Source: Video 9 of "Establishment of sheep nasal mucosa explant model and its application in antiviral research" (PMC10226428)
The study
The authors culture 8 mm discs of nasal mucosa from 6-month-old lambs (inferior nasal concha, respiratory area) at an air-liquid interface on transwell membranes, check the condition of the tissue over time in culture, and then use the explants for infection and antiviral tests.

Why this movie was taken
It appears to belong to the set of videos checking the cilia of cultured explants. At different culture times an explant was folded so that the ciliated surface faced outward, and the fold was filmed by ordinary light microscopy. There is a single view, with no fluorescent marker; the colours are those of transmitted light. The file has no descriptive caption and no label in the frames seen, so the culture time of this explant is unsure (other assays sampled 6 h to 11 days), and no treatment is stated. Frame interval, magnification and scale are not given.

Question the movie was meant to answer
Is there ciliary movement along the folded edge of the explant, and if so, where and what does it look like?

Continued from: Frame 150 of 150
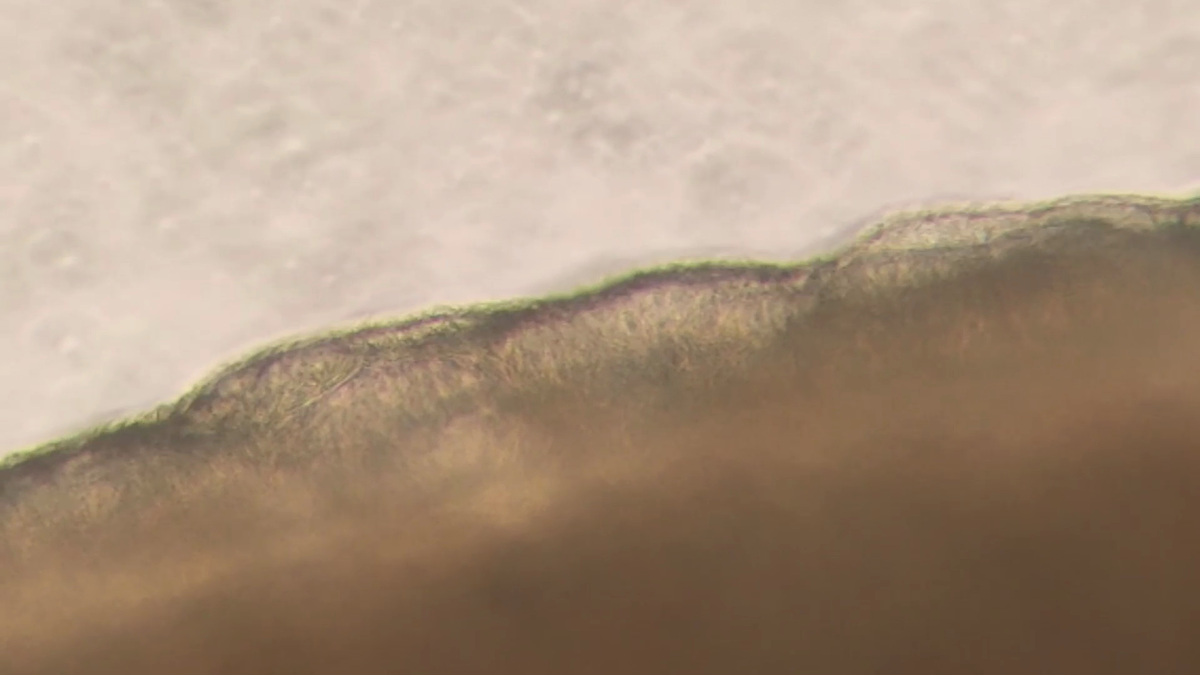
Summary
The sheep's respiratory mucosa lies folded with its airway surface facing the fluid. In such tissue generally, dynein bends each ciliated cell's motile cilia many times a second, and coordinated strokes move mucus one way. Here the cells' thin surface fringe flickers between slanted tufts and an even rim along the whole visible fold from frame 1 to frame 150, while the cell border beneath keeps its contour. The ciliated cells are therefore very likely beating.

The explant stays in place; early shifts are shared by the background and come with a slight shrinking of the view and a change of focus, complete by about frame 59. The crease and streaks that sharpen under the lower bulge by frame 50 fit a fixed fold coming into focus. The fluid moves toward the fold's upper end throughout the time it can be followed: a distant particle in frames 14–31, a distant large body in 34–56, a loose cluster skimming the bulges in 52–105, a small particle in 98–120, a round body beside the bulges in 111–150 and a dark body farther out in 135–150. The epithelium stays continuous, with no visible shedding.

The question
Ciliary movement is very likely present, along the entire visible border: on the bulges, their crests and slopes, and in the hollows between them. It looks like a fine flicker that renews itself from frame to frame, with patches a short way apart changing independently. Deeper tissue changes little and slowly, so focus changes, which would act on the border as a whole, cannot account for it. Passive fluttering is not formally excluded. No single stroke, rhythm or metachronal wave can be resolved. One-way tracer travel fits ciliary pumping, but convection or settling could also cause it.

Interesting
First, the current keeps one direction past several bulges, but it is not fastest at the cilia. The cluster slowed by about a third when closest to the fringe, and tracers well out moved as fast or faster, the most distant ones somewhat slower. In cilia-driven flow over human nasal samples, tracer speed falls with distance from the cilia (PMC5510807), so a background stream may contribute here. The tracers differ in size, depth and time, so I am confident of the flow but unsure of its cause. Tracking beads at several distances, before and after arresting the cilia, then reversing the explant in its dish, would test this; staining basal feet would show stroke polarity.

Second, the fringe flicker has no silent stretch in this view, which suggests a largely intact ciliated cover. In two other films of the set (Videos 1 and 11) the flicker is weaker along parts of the edge. Patchy ciliation or viewing angle and focus could explain that difference, so my confidence in it is low. High-speed imaging through focus, followed by acetylated-tubulin staining of the same edge, would separate these.

Third, the edge is scalloped into bulges, with a persistent crease under the lower one. These could be natural surface folds, swelling of the lamina propria or buckling from folding the explant. The contour is clear, its origin uncertain. Sections of fresh, cultured-flat and folded tissue would distinguish them.

